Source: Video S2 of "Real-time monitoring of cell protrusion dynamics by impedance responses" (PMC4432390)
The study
The authors record electrical impedance from cells growing on electrodes as a label-free readout of changes in cell shape after growth factors are added, and compare it with live microscopy of the same cell types.

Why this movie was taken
It is the microscopy counterpart of impedance recordings made with hepatocyte growth factor (HGF). The cells are MCF10A, a non-transformed human mammary epithelial line, carrying LifeAct-GFP, which labels polymerized actin (shown in grey, single panel). They were deprived of growth factors for 6 h, then given 50 ng/ml HGF at t = 0; no inhibitor is described. TIRF microscopy, evanescent field depth 90 nm, so only the part of the cell close to the glass is seen. One image every 20 s; the printed clock runs from -60 s to 1720 s. Scale bar 10 µm (value from the matching figure). The 1780 s length also fits one other movie of the paper, but the caption number and file order point to this one.

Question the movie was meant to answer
Do the cell's outline and its actin near the glass change after HGF is added, and if so, how, where and when?

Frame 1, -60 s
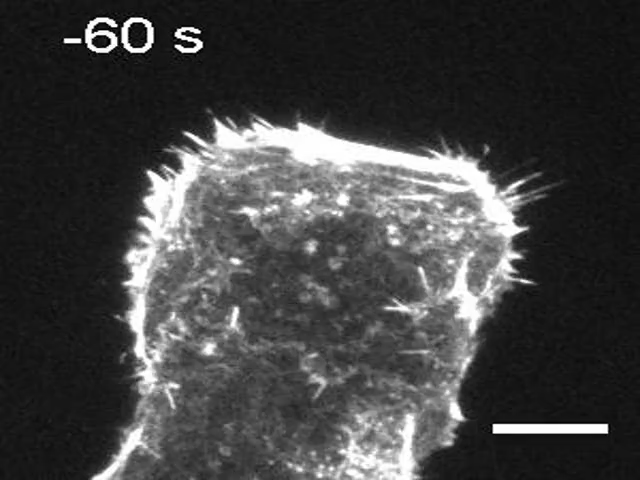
The ventral actin cortex of a mammary epithelial cell holds its free edge in place here, one minute before HGF arrives. In such cells the outline reflects a balance: branched actin assembled by Arp2/3 pushes the membrane outward as lamellipodia, while myosin-bound bundles, anchored to the glass through integrin adhesions, pull inward. HGF binds the receptor tyrosine kinase Met, and in other epithelia Met signals through PI3K and Rac to favour branched assembly, spreading and eventually scattering. The experiment asks whether, and how fast, that shift occurs at the basal surface, where LifeAct reports filamentous actin within roughly 100 nm of the glass.

After six hours without growth factors, the cell looks restrained rather than protrusive. Thick actin bundles line the front and sides, the front one nearly straight between two corners, as expected of an edge under tension, though tension is not measured. Short spikes and, at one corner, filaments several micrometres long project beyond it; these could be filopodia or retraction fibres, which a single frame cannot separate. No broad, thin lamellipodium fringes the bundles. Beneath the cell body, actin forms a sparse meshwork with puncta, possibly adhesion- or endocytosis-related, and a few short rods. This is the baseline against which HGF will be judged.

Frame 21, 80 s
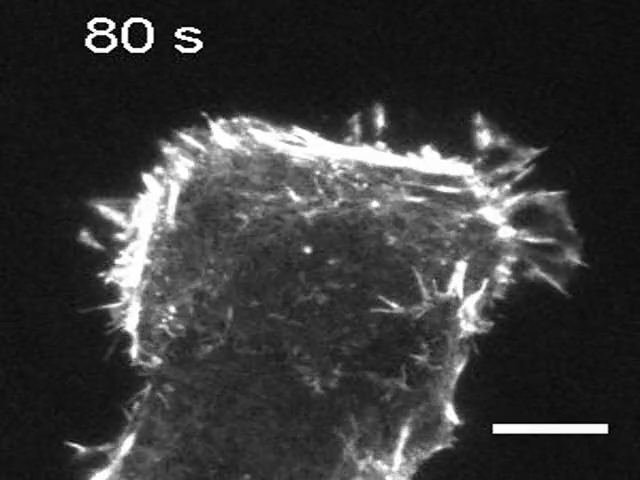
HGF switches this cell from holding its edge to pushing it outward within about a minute. Its outline is essentially unchanged through 20 s; by 40 s a small actin loop buds from one flank, by 60 s actin-rich protrusions have appeared on both flanks and ahead of the front, and by 80 s one corner carries a thin, ribbed veil about 6 µm beyond the old edge. The cell's footprint has then grown by about a fifth. The neighbouring cell behind it starts to protrude from its own outer corner at 40-60 s, so both cells probably answer a shared cue. This delay fits Met signalling through PI3K and Rac to Arp2/3, though none is visualized. The ribs are probably filopodia-like bundles joined by branched actin. Some patches seem detached from the cell, probably because the membrane between arches above the evanescent field and only the tips touch the glass.

The front bundle persists, so protrusion starts beyond a still-anchored contractile edge, most strongly at the corner. Puncta under the body fade gradually, beginning before the protrusions; actin turnover, cortex lifting or bleaching could explain this. One corner filament lengthened before 0 s, favouring a filopodium over a retraction fibre there.

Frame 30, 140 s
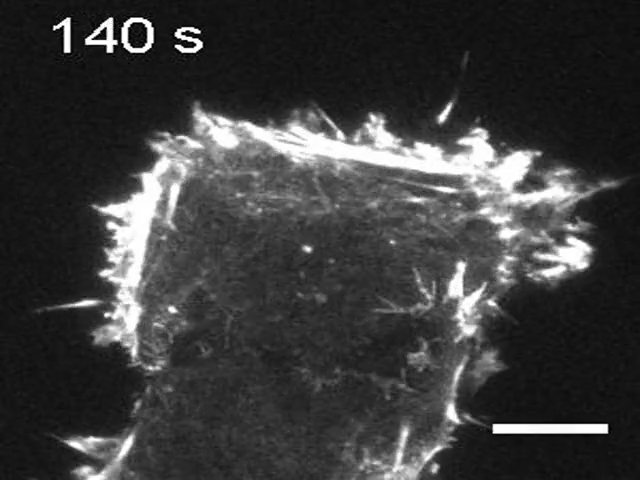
The cell now reinforces its new protrusions with actin more than it extends them. The corner veil's broad margin gains only about 1 µm over this minute, far less than during its first burst, while its ribs thicken and merge into dense lobes. Continued Arp2/3-driven assembly and bundling of the ribs probably contribute, but the veil settling closer to the glass would also raise the LifeAct signal.

Protrusion also spreads around the perimeter. Dense lobes line much of the front, filling gaps between earlier patches. A faint new veil emerges well behind the active corner, but it lies at or just beyond the probable cell-cell border, so it may belong to the neighbour, whose far corner also extends a veil roughly 6 µm long. On the opposite flank some outlying tips disappear, so not every protrusion stays on the glass.

Filopodia-like spikes about 6 µm long appear off the front and the opposite flank; the front one looks detached, so its base probably arches above the evanescent field. The edge bundles and ventral rods persist: the cell adds protrusive actin without dismantling its anchored contractile frame.

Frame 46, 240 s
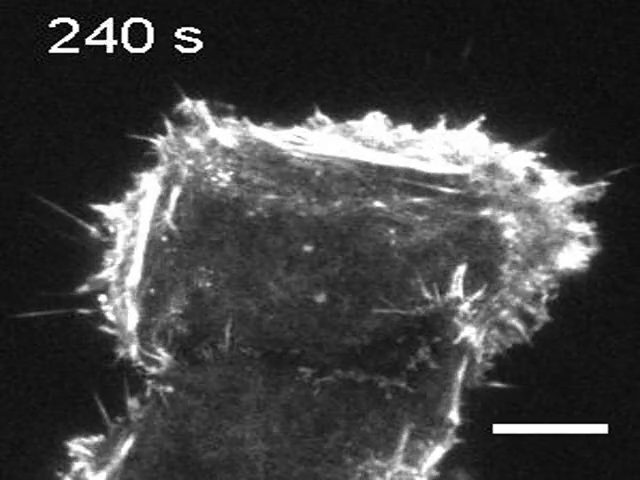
The cell is now joining its separate protrusions into a continuous lamellipodium. At the active corner, actin fills the gaps between ribs until the veil forms one fan. Its tip gains under 1 µm, but the veil spreads sideways into the notch along the flank, where the margin advances roughly 4 µm, mostly after 160 s. Ribs appear there first and webbing fills in between them, which suggests that branched assembly spreads along the edge while the membrane settles onto the glass. That settling would also support the earlier idea that detached patches were tips of an arched veil.

The front lobes fuse into a dense band ahead of the persistent bundle, and a ventral cluster of rods once near the flank edge is now enclosed by new veil. Not everything holds: the faint veil farther back, perhaps the neighbour's, widens until about 180-200 s, then largely disappears, having retracted or lifted. The opposite flank gains long, filopodia-like spikes but little width. New puncta beneath the quieter front corner could be nascent adhesions or endocytic sites.

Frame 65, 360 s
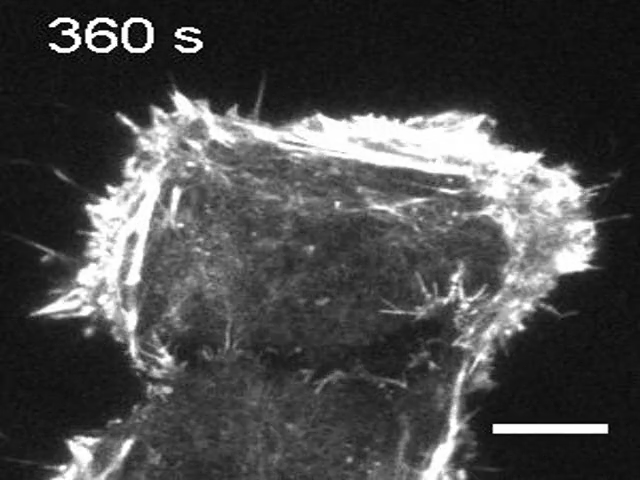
The cell now shifts its protrusive activity toward the flank opposite the first fan, where two filopodia-like spikes appear to act as a frame for new membrane. Actin appears beside one spike by 280 s, bridges to a second by about 320 s and forms a ribbed veil by 340 s. Within the next 20 s it narrows to a pointed wedge about 5 µm long, so the web between the ribs probably collapsed, or lifted out of the evanescent field. Dense short protrusions nevertheless fill in along this flank and the adjoining corner, outside a bundle that has partly split in two.

The original fan has stopped advancing: its tip holds, while its rearward side draws back about 2 µm and its ribs give way to actin running along the edge, possibly through contraction. The front band fills in further ahead of its persistent bundle. The new ventral puncta fade by about 300 s without visibly growing into bundles, making maturing adhesions less likely.

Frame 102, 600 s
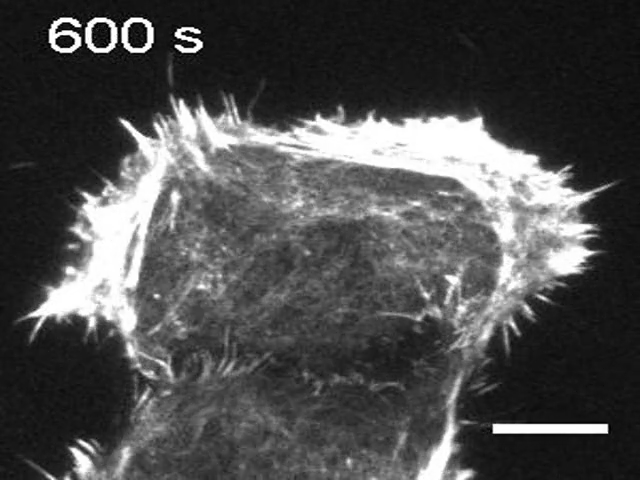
The cell is now consolidating its protrusions, building them into a dense actin rim while its footprint, which rose by more than a third up to 340 s, barely changes. On the later-active flank, the wedge's base fills by 400 s and the short protrusions merge by about 480 s into a nearly solid band; the margin and wedge tip gain only 1-2 µm. This quick refilling favours local regrowth or membrane resettling over lasting collapse.

The first fan holds its reach but changes architecture: spikes sharpen along its edge, and an actin arc at its base becomes clearer, running into the front bundle. From about 420 s, actin within the fan drifts inward at roughly 0.2-0.3 µm/min while the tips move much less, so continued assembly near the edge probably balances this retrograde flow. Myosin probably gathers the flowing filaments into the arc, though myosin is not shown. At the opposite front corner, parallel rods spanning the edge suggest filopodial roots.

Ventral actin, dimmed by about a third during the first burst, has recovered most of its signal here and in the neighbour. Bleaching therefore cannot be the main cause of the earlier fade; turnover, cortex contact or a focus change could be. A comb of fine rods also grows along the rear, probably at the border with the neighbour.

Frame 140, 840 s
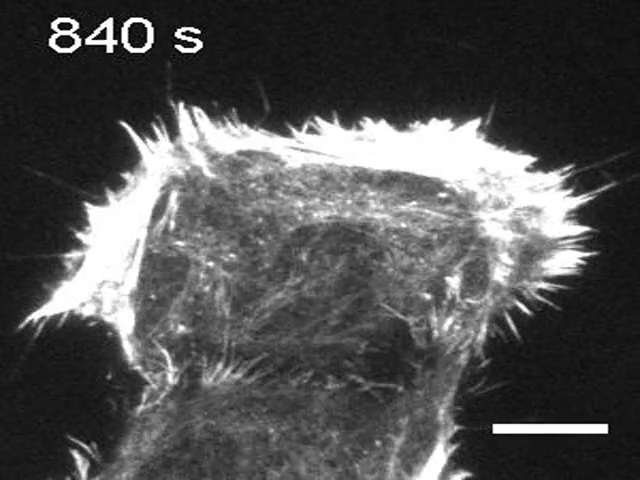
The cell keeps its spread outline while remodelling the actin behind it, so the HGF response has shifted from gaining area to reorganizing. Neither the first fan nor the opposite wedge advances noticeably, but fine, filopodia-like filaments now reach about 5 µm beyond both; those at the fan are clear by 720 s. Formin- or Ena/VASP-driven elongation could extend such filaments without a matching lamellipodial advance, though neither protein is shown.

The arc at the fan's base drifts inward by roughly 1.5 µm while the fan's tips move much less, so retrograde flow continues, slowing after about 780 s. The arc also loosens after about 760 s: by 840 s its smooth inner border is broken into patches, and a thin strand from the ventral actin band meets it. Filaments carried inward may be joining the ventral network; local disassembly or partial lifting could add to the loss. The front bundle largely persists, so the loosening is local.

Behind the fan, the flank-edge bundle fades while nearby ventral rods multiply and align, perhaps redistributing anchorage inward. Fine oblique fibres become clearer beneath the rear half, crossing a rounded, actin-poor area that probably marks the nucleus, and the rear comb persists.

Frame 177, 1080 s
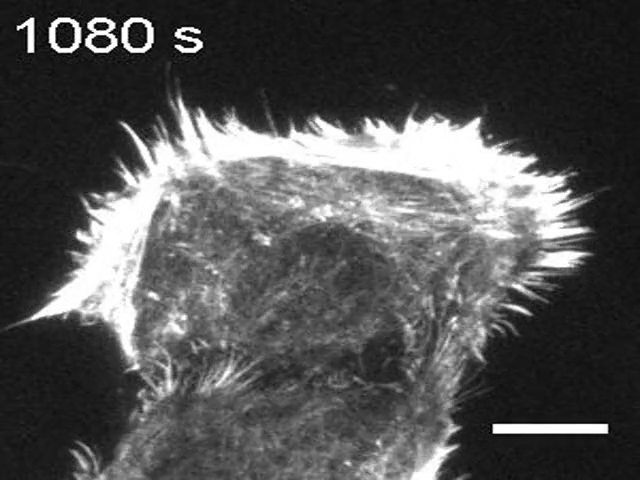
The cell now turns over its protrusive actin within a nearly fixed outline. The arc at the first fan's base continues to break up as its remnants drift about 1 µm further inward, and it is largely gone by 1080 s, leaving the fan's inner border merging with the ventral meshwork. Meanwhile, short fibres parallel to the front become clearer in the ventral band from about 920 s and run toward the fan. The inward drift favours arc filaments being carried into this ventral network, but separate assembly or closer contact with the glass remains possible.

The fine filaments ahead of the fan mostly withdraw or leave the evanescent field by 960 s, so that extension was transient. Behind the fan, spikes become curved, while the bright ventral cluster dims and thin flank-parallel fibres take over.

Along the opposite flank, the rim becomes more serrated as actin between spikes thins, suggesting that bundles outlast the web. The wedge tip shortens by about 1 µm until 980 s, then sends out a thin filament by 1080 s, more like a probing filopodium than steady advance. Spikes at the adjoining corner lengthen. The front bundle persists.

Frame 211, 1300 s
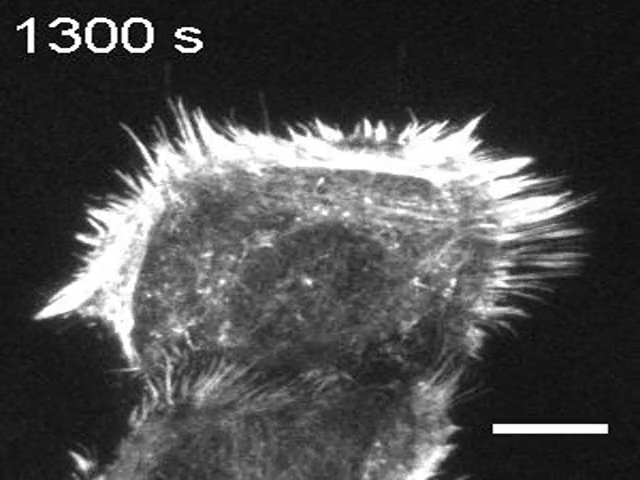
The cell now loses lamellipodial web at the first fan while its actin ribs stay out, so the fan becomes a row of long, separate spikes. The change is gradual: gaps deepen between ribs from about 1140 s, and by 1300 s the web's margin lies roughly 3-4 µm further back while most spike tips hold their reach. These spikes probably began as embedded ribs and now act partly as retraction fibres, with adhesive tips resisting the withdrawal. Inward actin flow through the fan has nearly stopped, which fits waning assembly, although stationary spikes now dominate that region. Myosin-driven retraction or lifting of the web could also expose them.

A similar opening deepens mid-front from about 1200 s, where a gap separates outer spikes from the front bundle. The bundle stays dense, but its end away from the fan shifts inward by about 1 µm while the fan end holds, an early sign that anchorage or tension is changing there. The wedge's fine tip is mostly lost by 1120 s and reappears only briefly, so its extension was transient.

Behind the fan, flank-parallel fibres fade, while the rear comb spreads along the probable cell-cell border, perhaps as that junction remodels.

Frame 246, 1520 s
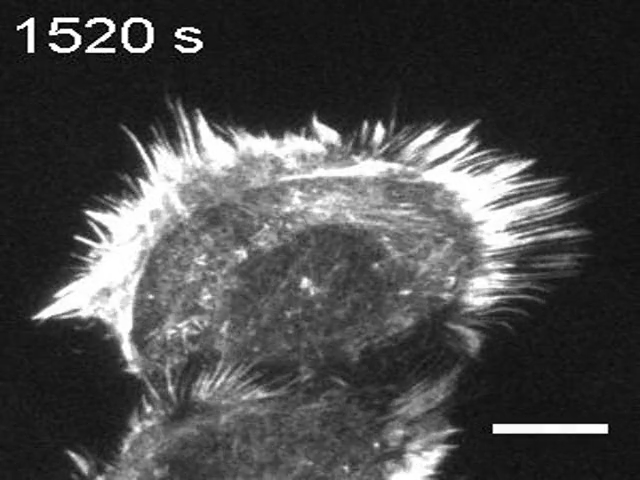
The cell now pulls in and thins the thick front bundle that had lasted since before HGF, while its ventral actin draws into a rounder outline inside the anchored spikes. The bundle's middle and its end away from the fan move inward by about 1 µm, the fan end less, so the bundle swings inward as if anchorage at the far corner were giving way. Thinning begins by about 1360-1400 s; by 1520 s the half away from the fan has frayed into a dimmer meshwork, leaving a slender, bowed strand toward the fan. The steady movement favours contraction or loss of anchorage, with crosslink loss or severing, over simple lifting. In other epithelia Met also activates RhoA and actomyosin contractility [PMC4422589], but neither is imaged here.

At the first fan, the arc lost by 1080 s is replaced: from 1400 s a smooth, dense inner border forms and ends about 2 µm further inward, while most spike tips hold. Together with further opening between the ribs, this supports retraction against adhesive tips, probably myosin-driven, over simple web lifting.

Behind the fan, a dark gap widens toward the neighbour, leaving an isolated actin patch at the flank. The cell's rear margin has withdrawn or lifted there; the comb at the other end persists, so full separation is not shown.

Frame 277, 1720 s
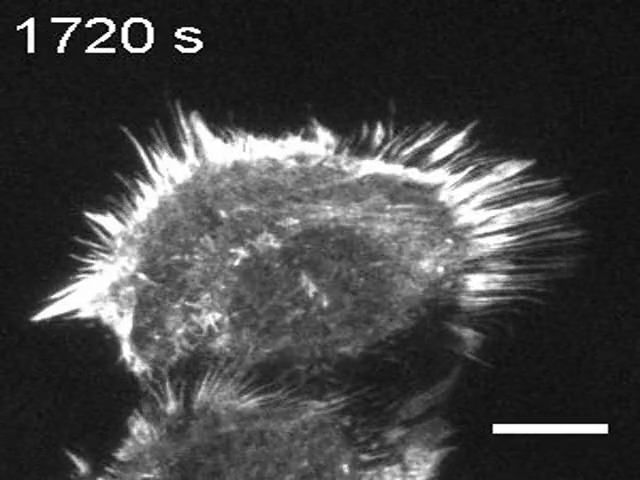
The cell loses most of its original front bundle, and the ventral meshwork becomes continuous with the base of the protrusions. The remaining strand keeps moving inward, by about another 0.6 µm to 1620 s, and thins until by 1720 s only a dense segment several micrometres long remains beside the fan. Meshwork around it stays within the evanescent field, favouring disassembly or fraying during inward contraction over lifting. The opposite flank's inner bundle also breaks up, and its dense rim thins from the inside while its spikes hold.

At the fan, the inner border retreats another 1-2 µm and loses density, while most spike tips stay put. This fits continued retraction against adhesive tips, with declining branched actin. Short branching rods accumulate beneath the rear half of the body. The rear comb persists, its rod bases following the neighbour's margin beside the gap, which favours the neighbour as its owner. Scattering is not shown.

Overall, this cell protrudes within about 40-80 s of HGF, consolidates, then pulls its contractile frame inward and partly retracts, ending with a footprint about a tenth below its peak but still about a fifth above baseline. One cell without an untreated HGF control cannot attribute the later phases specifically to HGF.

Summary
Before HGF, the cell holds its free edge with thick actin bundles, probably under myosin tension, and lacks a broad lamellipodium. Known Met signalling through PI3K and Rac to Arp2/3 could tip this balance outward; none of these proteins is imaged. A first actin loop buds at 40 s, and by 80 s protrusions ring the edge and one corner extends a ribbed veil about 6 µm; the neighbouring cell protrudes on the same schedule. By 240 s, actin has filled the spaces between ribs into a fan, and from 280 s the opposite flank builds its own veil and wedge. The footprint grows by more than a third up to 340 s, then stays level to about 900 s. During this plateau, actin in the fan flows inward at roughly 0.2-0.3 µm/min; the arc at its base drifts inward, loosens after 760 s and is largely gone by 1080 s. From 1140 s, the fan's web withdraws between persistent spikes. A new inner border forms from 1400 s and retreats, while the front bundle swings inward, thins and is mostly lost by 1720 s, when the footprint is about a tenth below its peak.

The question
Yes: this cell's outline and basal actin both change after HGF. The edge is nearly unchanged through 20 s, protrudes from 40-80 s, first and most strongly at one front corner, and gains an opposite veil after 280 s. The -60, 80 and 240 s frames show the early change; 600 s shows consolidation, and 1300, 1520 and 1720 s show web loss and inward movement and loss of the bundle. The movie describes how, where and when clearly, but answers causation only partly. Timing, and the matching response of the neighbour, favour HGF. In a companion movie, a cell given EGF with its EGF receptor blocked kept its footprint within about 6%, so adding medium need not cause spreading; that is not an HGF control, however, and no vehicle or Met-inhibitor control is shown. TIRF also cannot fully separate retraction from lifting.

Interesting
First, protrusion precedes thinning of the front bundle by more than 20 minutes, and the bundle then moves inward as it is lost. Protrusion may therefore not require dismantling the contractile edge, which could later pull free of its anchorage. The order and movement are clear, the cause uncertain; imaging myosin light chain and paxillin with LifeAct, with and without Met inhibition, would test it.

Second, fan spikes hold while the web between them withdraws. Lamellipodial ribs may become adhesive retraction fibres, storing the cell's earlier reach. I am moderately confident. In companion EGF movies, an untreated cell spread and then retracted, whereas a blebbistatin-treated cell showed no clear retraction by about 1000 s, which fits a myosin role; a CK-666-treated cell still spread by roughly a fifth, so Arp2/3 dependence should not be assumed. Paxillin imaging, a membrane marker and these inhibitors with HGF could separate adhesion, retraction and lifting.

Third, a comb of fine actin rods grows at the probable cell-cell border, clearly from about 400 s, and persists as a gap opens beside it. It could be junction-linked bundles under tension or the neighbour's protrusions reaching beneath this cell. The rod bases follow the neighbour's margin, which favours the second, but ownership is not proven; mosaic two-colour LifeAct with E-cadherin labelling would tell.

